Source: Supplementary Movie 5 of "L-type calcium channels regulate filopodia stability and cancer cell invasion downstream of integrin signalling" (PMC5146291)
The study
The authors grow human cancer cells on matrix-coated glass, image their filopodia (thin, actin-rich, finger-like protrusions), and test what calcium channels and integrin signalling do in them.

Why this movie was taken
It is the felodipine condition of a set that also has a DMSO control and a second drug, amlodipine besylate. Felodipine (10 µM) blocks L-type calcium channels. The cells are MDA-MB-231 (human triple-negative breast cancer) on fibronectin, plated with the drug for at least 2 h before imaging. They transiently express MYO10-mCherry (labelled MYO10-RFP), a motor protein that induces filopodia and forms spots at their tips; inactive MYO10 can also sit in the cytosol or in vesicles inside the cell. They also express the calcium probe GCaMP6s, brighter when calcium rises. Panels, left to right: MYO10 (grey), calcium probe (grey), merge (MYO10 red, calcium probe green). Live TIRF microscopy, 100x objective, one image every 5 s; printed clock 0 to 640 s. Scale bar 20 µm.

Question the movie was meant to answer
With felodipine present, how do MYO10 spots at filopodia behave over time (number, movement, how long each lasts), and what is the calcium signal there?

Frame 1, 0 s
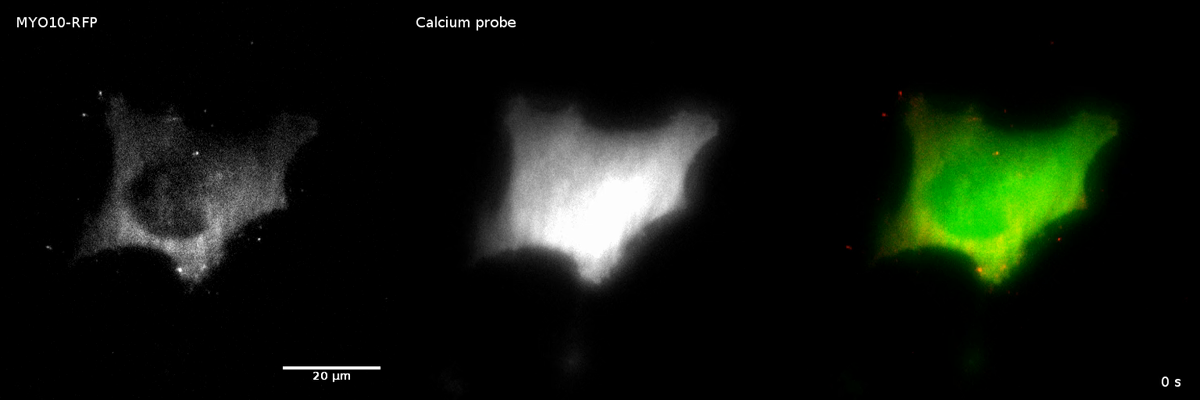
This is a spread MDA-MB-231 cell gripping fibronectin, probably through integrin adhesions, with concave edges slung between its protruding corners. In such cells, MYO10 dimerises when activated at the membrane and walks along bundled actin to filopodium tips. There it helps tether and activate integrins, although integrins can reach filopodia without it (PMC8456781), so tips can probe and attach to matrix. Calcium entering through L-type channels could activate proteases such as calpain, and adhesion proteins cut or recruited at the tip could decide whether a filopodium stabilises. Felodipine tests that calcium supply; it has acted for at least 2 h, so we are seeing a treated state, not the onset of a response.

Right now the cell has few MYO10-marked tips. Scattered puncta lie just beyond its edges, probably on filopodia whose unlabelled shafts are invisible, while much of its MYO10 is diffuse in the cytosol and excluded from the nucleus. This fits a largely inactive motor pool, though overexpression alone could also leave excess. A punctum over the cell body, near the nucleus, has a dimmer partner touching it and could be a vesicle pair or a filopodium beneath the cell.

GCaMP6s fills the cell body, with no distinct signal at the outlying puncta. Its brightness also reflects probe amount and cell thickness, so it does not establish high calcium; changes over time will be more informative.

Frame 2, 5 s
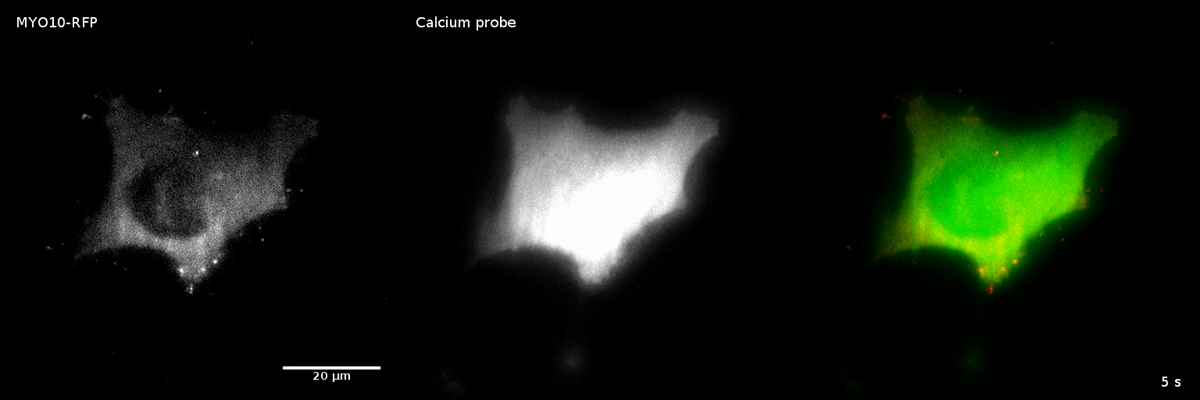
Cytosolic calcium may rise across the cell body within these 5 s. GCaMP6s brightens by about 13% where it is not saturated, and its saturated zone spreads through the central and lower cell while the outline barely changes, so spreading or new probe synthesis cannot explain it. Diffuse MYO10 brightens too, by about 6%, so part of the step is probably a shared focus change; only the larger GCaMP6s gain hints at calcium. If that part is real, L-type block has not silenced calcium signalling: stores in the endoplasmic reticulum or other entry routes could supply it, as could incompletely blocked channels. Saturation hides its size, and no clear separate signal appears at the outlying MYO10 spots.

MYO10 is also redistributing at the lower corner, where several more puncta are visible, including one just beyond the edge. MYO10 travels along filopodia at about 0.3 to 1.4 µm per second in other work (PMC5077179), so clusters could form or move this fast, although better focus could also reveal existing ones. One interval cannot link these spots to the calcium change, and most MYO10 remains diffuse.

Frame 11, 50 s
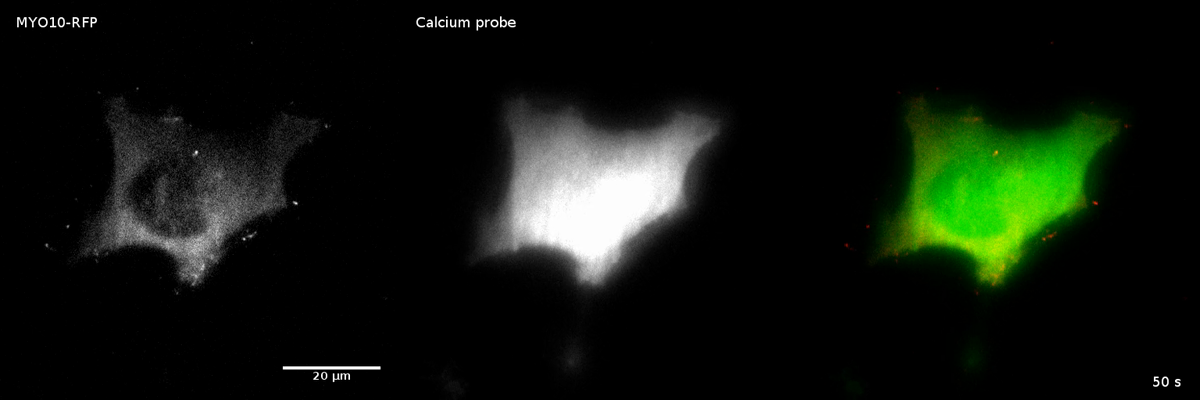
The cell keeps making and losing MYO10 spots without advancing its edge. The cluster at the lower corner thins out by 20 s, and its spot just beyond the edge disappears; one bright spot nearby holds until about 40 s, then fades or moves. Meanwhile spots appear beyond the upper right corner by 30 s, and others come and go along the lower right edge, ending as a short, elongated group at 50 s. Many edge spots thus last only seconds to tens of seconds, probably because filopodia retract, MYO10 detaches, or tips lift out of the TIRF field. Short-lived tips would fit poor adhesion to fibronectin under felodipine. In the paper's DMSO movie, tips are far more numerous and many stay put for minutes, which supports that reading, though each condition is one movie.

The paired spot near the nucleus stays put throughout, which sets it apart from this turnover and favours tethered vesicles or a stable structure beneath the cell.

GCaMP6s gives back roughly half of its early gain by 50 s, without a clear pulse; any signal at the edge spots is faint. This could be calcium easing, bleaching or a focus shift. Diffuse MYO10 thins mainly over the right half of the cell, so that change is regional rather than simple bleaching.

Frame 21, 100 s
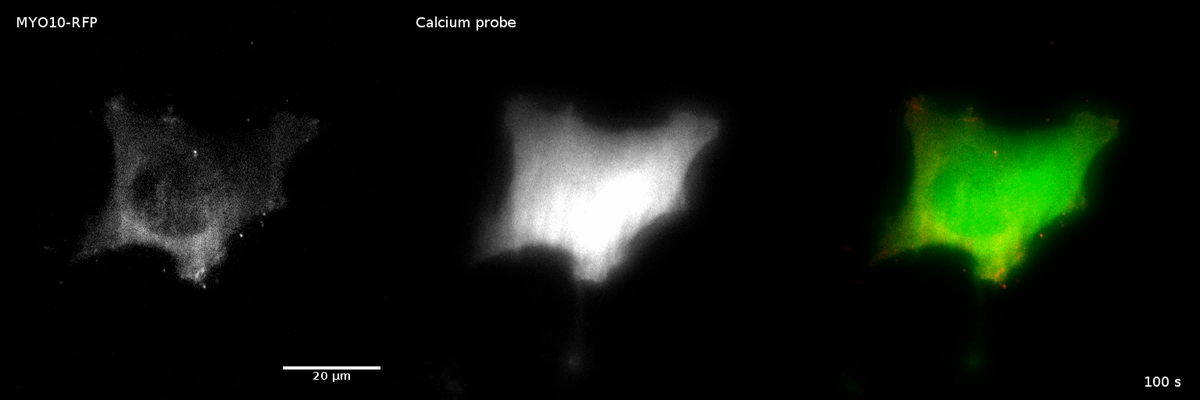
The cell keeps turning over its MYO10 spots, and few last the whole interval. Beyond the lower left corner, spots become a short streak at 65 s, perhaps as a filopodium sweeps sideways or MYO10 moves along its shaft, and are lost by 85 s. Off the right corner, a spot appears about 2-3 µm closer to the cell at 75 s than at 70 s and then vanishes, as if that filopodium is pulled back. One spot beside the lower right edge, left from the 50 s group, stays nearly in place through 100 s, so some tips may still hold the matrix for about a minute under felodipine. By 100 s, MYO10 gathers at the upper left corner and just past the lower one.

Diffuse MYO10 has more than halved over the right half of the body since the start, yet barely changes to the left of and below the nucleus. The cytosolic motor is probably redistributing, or that part of the cell is lifting out of the TIRF field; bleaching would dim every region.

A thin process below the lower corner carries GCaMP6s with no MYO10 tip spot. It has been visible since the first seconds and only flickers, so it is probably a retraction fibre rather than a site of new calcium entry. In the body, GCaMP6s saturation shrinks late on, perhaps as calcium eases or the probe bleaches.

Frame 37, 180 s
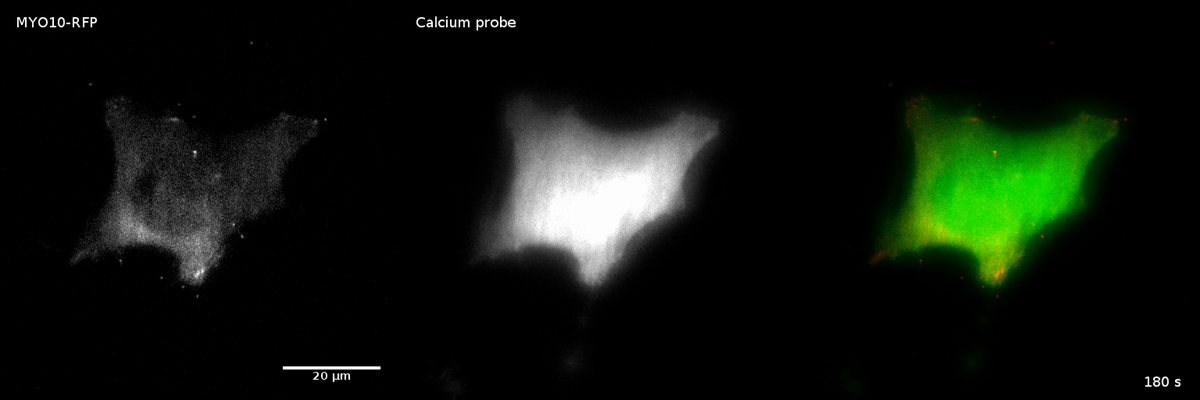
The cell now shows two kinds of MYO10 spot: brief ones, and at least one that holds. The spot beside the lower right edge stays nearly fixed through 180 s while losing about half its brightness. With its earlier track, that is over two minutes, probably a filopodium tip anchored to fibronectin that is losing MYO10 or bleaching. So felodipine does not prevent long-lived tips here. By contrast, a bright spot further out on that side at 140 s is gone by 155 s, and one under the lower left arm flashes at 165 s. Another spot there, from 170 s, begins to slide outward along the arm's edge, as a filopodium drifting sideways would.

At the lower corner, MYO10 brightens into a cluster at 125 s, then becomes a short streak inside the edge. It may be gathering on actin bundles at filopodium bases, though adhesions or vesicles are possible. Over the right half of the body, diffuse MYO10 stays low, so its earlier loss was not a passing flicker.

GCaMP6s stays broadly bright without a clear pulse, and signal at the spots is faint at most. The thin process dims at 130-150 s and is bright again by 160-180 s, which fits intermittent contact with the TIRF field.

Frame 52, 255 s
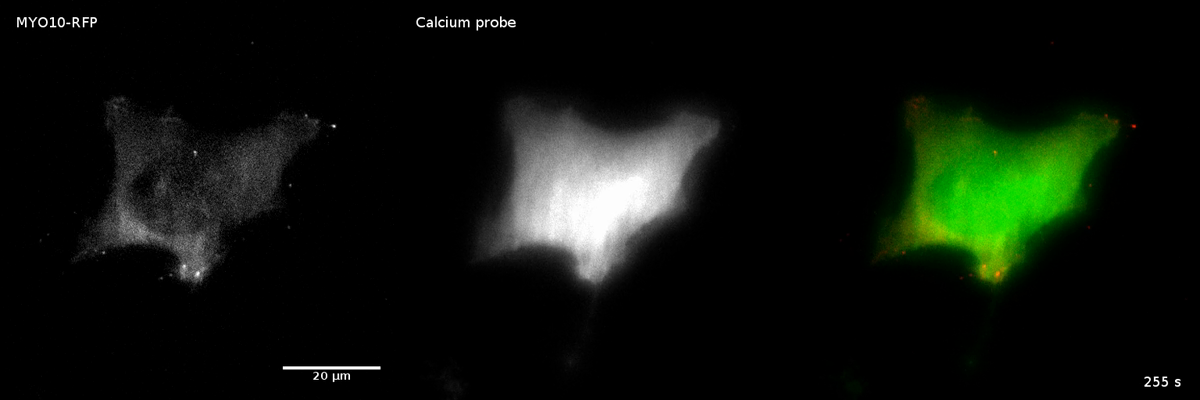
A filopodium off the upper right corner is loading MYO10 toward its tip. A faint streak appears about 2-3 µm beyond the edge by 220 s, still elongated at 230 s, then condenses into a bright spot at 240-255 s. MYO10 moving along the shaft and gathering at its end would explain this, though a filopodium moving sideways could also look streaked. Thus, with L-type channels presumably blocked, this cell can still assemble bright tips.

The long-lived spot beside the lower right edge fades to nothing by about 215 s, giving a lifetime near 170 s. Another spot further up that side moves roughly 2 µm inward between 190 and 220 s, suggesting partial retraction, then pauses. Beneath the lower left arm, a spot slides outward along the edge by about 2.5 µm between 180 and 200 s, then slows, probably a filopodium drifting sideways. At the lower corner, the streak resolves into separate bright clusters, so MYO10 accumulation there outlasts individual peripheral spots.

Diffuse MYO10 begins to recover over the right half of the body while thinning at the lower corner. GCaMP6s in the body declines slowly, consistent with easing calcium or bleaching. A faint GCaMP6s spot sits on the new bright tip, far dimmer than the body; it could be probe in the tip or bleed-through from MYO10.

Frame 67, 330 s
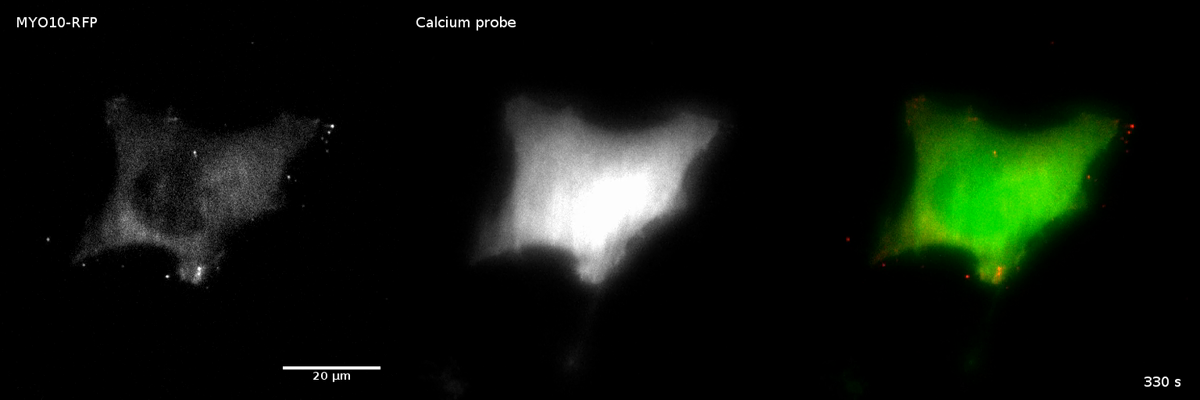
The cell gains a burst of MYO10 spots along its right side late in this interval. Until 305 s the filopodium tip formed off the upper right corner is nearly alone there, with one weaker spot beside it. By 320 s several more trail down that flank, and by 330 s some have faded while a small group remains by the corner. New tips may be forming together where actin is locally active, or existing filopodia may be settling into the TIRF field. A spot far beyond the lower left arm, present from 285 s, also brightens, as would fit a wider contact or focus change. The original corner tip stays within about 1 µm of its place for about 90 s, another fairly durable tip under felodipine.

Beside the lower corner, a trio of outer spots at 290 s gives way to one bright spot by 315-320 s, while MYO10 clusters inside the edge reshuffle but persist. Diffuse MYO10 keeps growing over the right half of the body, now about twice its 180 s level, as it drains from the lower corner.

GCaMP6s in the body climbs by about 12% between 295 and 330 s, overlapping the burst. Overall MYO10 brightness barely changes, so bleaching or a shared focus shift explains this poorly; a modest calcium rise is possible, but one coincidence does not link it to the tips. The two brightest tips carry only a faint GCaMP6s spot.

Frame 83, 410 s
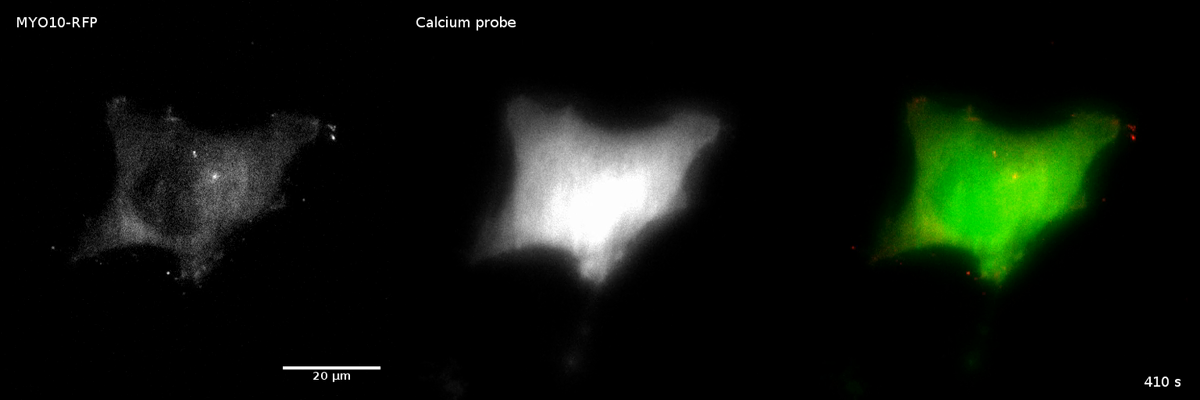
The cell lengthens one filopodium at its upper right corner and then loses the older tip beside it. By 345 s two compact MYO10 spots sit there. Between 365 and 375 s the newer one shoots about 2 µm outward on a slant, trailing a thin MYO10-labelled shaft, then stays out and brightens. This is direct evidence of extension under felodipine; similar second extensions from a settled, adhering tip are known for MYO10 filopodia (PMC5651867). The older tip, fixed since about 230 s, breaks into a dim streak at 410 s, so it lasted nearly 3 minutes.

MYO10 leaves the lower corner. Its clusters, still bright at 365 s, are only a faint haze by 370 s, and diffuse MYO10 there also falls, so the motor probably dispersed as local actin bundles came apart. The outer spot beside that corner outlasts them, holding from about 315 to 410 s.

Beside the nucleus, a bright MYO10 spot stands out from 375 s within 1 µm of a faint patch seen since the start. It may be a fixed perinuclear structure gaining MYO10 or nearing the membrane. Diffuse MYO10 around it keeps rising.

GCaMP6s in the body stays raised to 370 s, drops by about 9% by 390 s, then partly recovers. Overall MYO10 brightness stays steady, so calcium could be fluctuating modestly. The brightest tips show only faint GCaMP6s.

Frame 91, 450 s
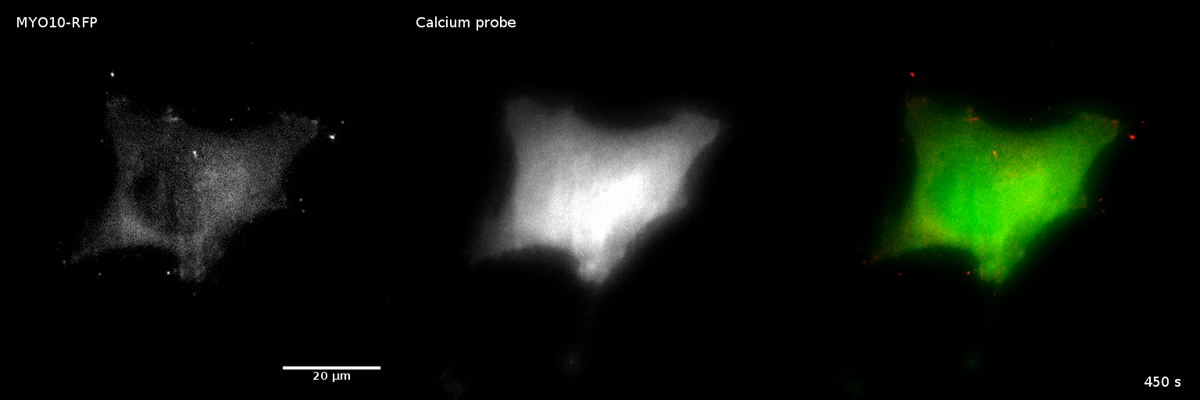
The cell extends or reveals a filopodium off its upper left corner, which earlier carried only brief tips closer in. MYO10 appears there at 425 s, brightens steadily to a maximum by 440 s and holds to 450 s, about 4-5 µm beyond the edge, while moving less than 1 µm outward. Its nearly fixed position suggests a tip already extended and touching the matrix that then loads MYO10, though settling into the TIRF field would look similar. At the upper right corner, the remains of the older tip fade away, while the newly extended one beside it becomes a single compact spot that holds still, as if now anchored. The spot beside the lower corner reaches about 135 s, so durable and brief tips still coexist under felodipine.

The bright spot over the cell body beside the nucleus fades by 445 s and is gone at 450 s, while the older pair nearby stays. Having stood out for a little over a minute, it could be a vesicle leaving the membrane or a cluster dispersing.

GCaMP6s rises slightly to 430 s, then drops by about 10% by 450 s while MYO10 brightness holds, perhaps as calcium eases. The brightest tips carry a faint GCaMP6s spot only, several-fold dimmer than the body.

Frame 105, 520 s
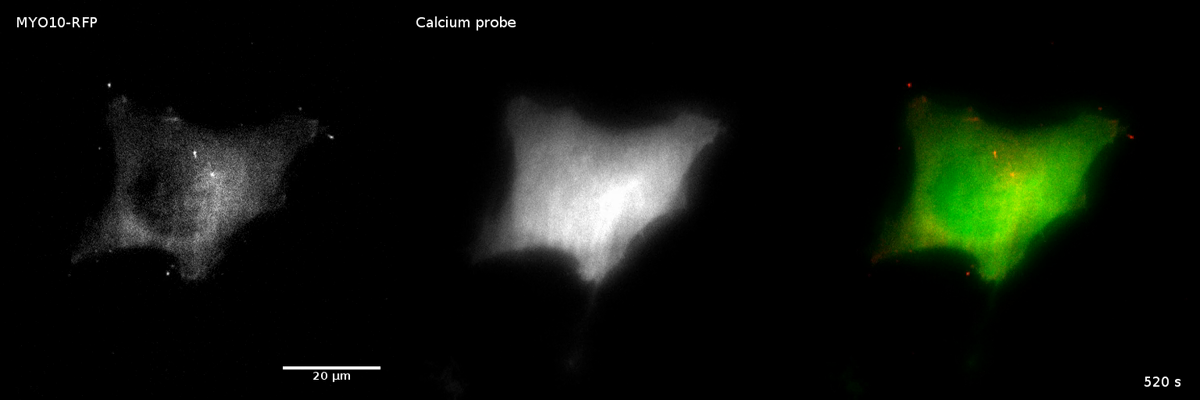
The cell is pulling in one tip while another loses its compactness. The MYO10 spot off the upper left corner barely moves until 475 s, is lost at 480-495 s, then returns at 500 s, about 1.5-2 µm closer to the cell, and stays. If it is the same filopodium, it probably let go, lifted out of the TIRF field as it retracted and touched down again. The upper right tip stays compact to 485 s, then elongates and by 505-520 s is a dimmer spot with a streak toward the cell, as if MYO10 is slipping back, fresh MYO10 is arriving along the shaft, or the filopodium is bending. Its end keeps its place, so the tip has probably not detached. A row of spots beside the lower right edge lasts only tens of seconds, whereas the spot by the lower corner has now held for about 200 s.

Over the cell body, diffuse MYO10 keeps building beside the nucleus, by nearly half since 450 s, and a sharp spot is present by 520 s at the site that was bright at 375-440 s. A recurring spot suggests a lasting perinuclear structure that comes and goes from the membrane, more than a new vesicle.

GCaMP6s declines by about 6% as that MYO10 signal brightens, so a shared focus loss is less likely and easing calcium or probe bleaching more so. GCaMP6s at the bright tips is faint at most.

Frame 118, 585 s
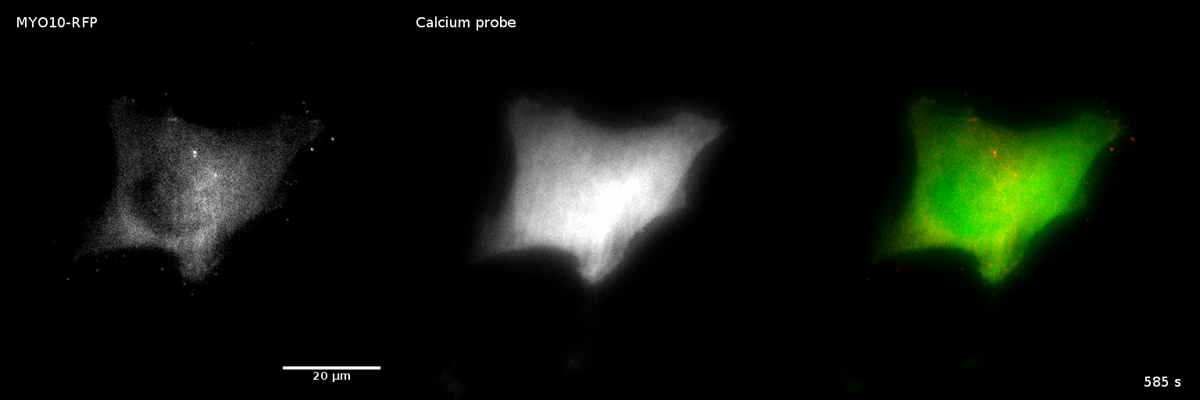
The cell loses two MYO10-marked tips on one side while keeping the upper right corner active. The upper left spot and the one beside the lower corner, which had held for about 200 s, are both faint or gone by 530 s. They may have retracted, shed MYO10 or lifted off the matrix. A focus shift could link the two losses, but the upper right tip stays bright, so it would not explain everything.

That tip steps about 1 µm outward at 525 s with MYO10 visible along its shaft, then condenses into a spot by 530 s, so the streak probably fed a short renewed extension. A second spot appears below it by 545 s and persists to 585 s, so new tip accumulation continues under felodipine. Fainter spots then scatter along the right flank.

Over the cell body, the recurrent spot dims in place. In the older pair, the partner that was dim from the start becomes nearly as bright as the main spot, so it may be gaining MYO10 or nearing the membrane. Diffuse MYO10 also spreads over the nuclear area and refills the lower corner, softening the nuclear shadow.

GCaMP6s rises by about 6% from 520 to 585 s, so bleaching alone cannot explain its changes. Diffuse MYO10 rises too in several regions, leaving focus possible; the outer tips show only faint GCaMP6s.

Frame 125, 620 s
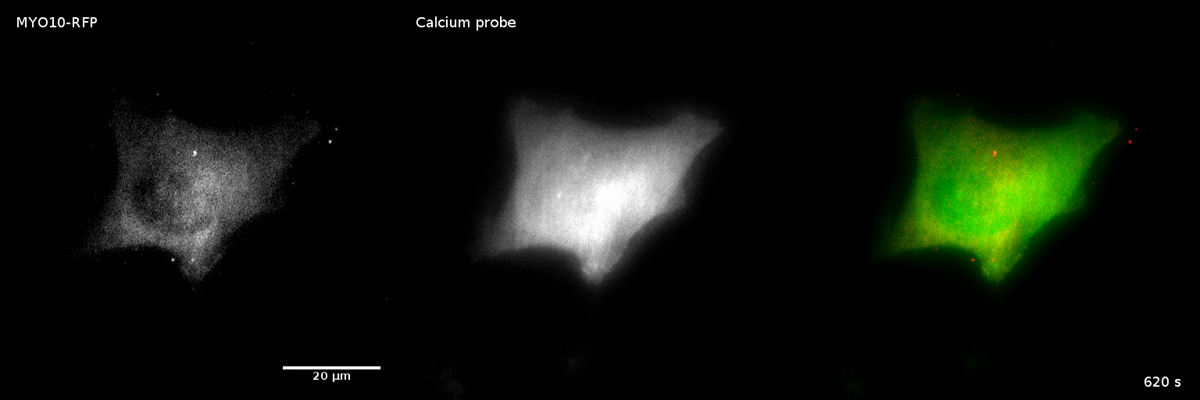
The cell drops most of its outer tips but keeps one bright one at the upper right. MYO10 spots scatter down that flank at 590-595 s, yet from 605 s a single bright spot dominates, with a faint neighbour beyond it at 620 s. This is the filopodium that lengthened at 365-375 s, so its tip has held within about 1-2 µm for over 240 s. The lower spot that had lasted since 545 s is gone and faint spots around the cell fall to fewer than half. These filopodia probably differ in how firmly they hold fibronectin, but both labels also dim at the upper left corner after 600 s while MYO10 under the body does not, so that part of the cell may be lifting out of the TIRF field. Beside the lower corner, a new spot appears at 615 s and is still there at 620 s. Over the cell body, the older MYO10 pair persists while the recurrent spot disappears.

GCaMP6s declines again by about 10%, undoing the recent rise. A tiny GCaMP6s spot flashes over the nuclear region at 600 s, nearly vanishes, then returns at about the same place at 620 s. It could be a local calcium release site or a probe-containing vesicle flickering in the TIRF field. MYO10 shows no matching spot there, and the outer tips carry only faint GCaMP6s.

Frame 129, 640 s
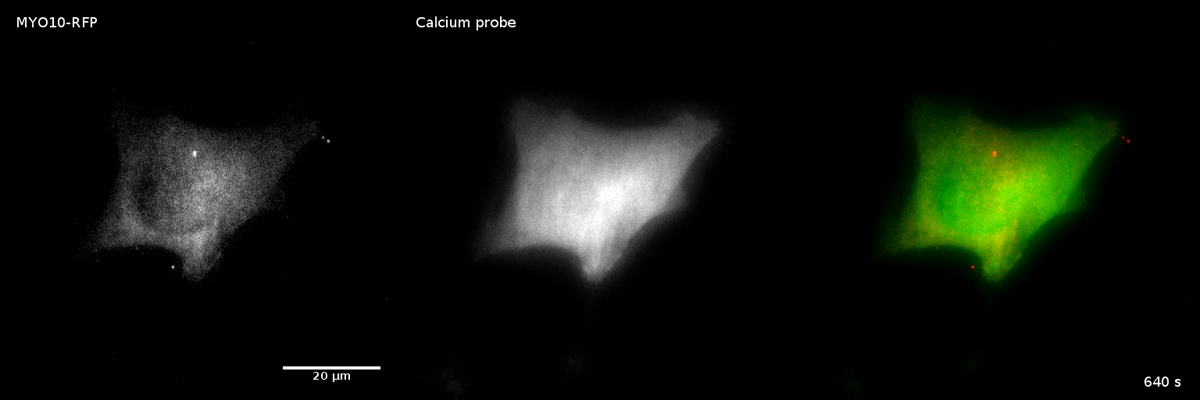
The cell ends the movie still running both kinds of filopodium. At the upper right corner, the tip MYO10 spot stays almost in place, so this filopodium, extended at 365-375 s, has kept a tip for about 270 s and is probably still anchored. Its faint outer neighbour is lost, and a second spot sits between it and the cell from 625 s, either MYO10 on the shaft or another tip. The new spot beside the lower corner dims and moves about 2.5 µm outward by 635 s, then returns about 1 µm, as a filopodium that extends and partly retracts, or sweeps sideways.

GCaMP6s dims by a further 6-7% overall, and both labels weaken at the upper left corner, so loss of contact may add to bleaching or easing calcium. The small spot over the nuclear region flickers and fades in place; lingering for tens of seconds, it looks more like a probe-containing structure than a brief calcium release.

Over 640 s, felodipine-treated filopodia were few but not absent, lasting seconds to about 270 s, with at most a faint GCaMP6s signal at the brightest outer tips. In the paper's DMSO movie, tips are about ten times as numerous, many last minutes and most show a clear GCaMP6s spot. That fits a loss of stable tips under the drug, though each condition here is one movie.

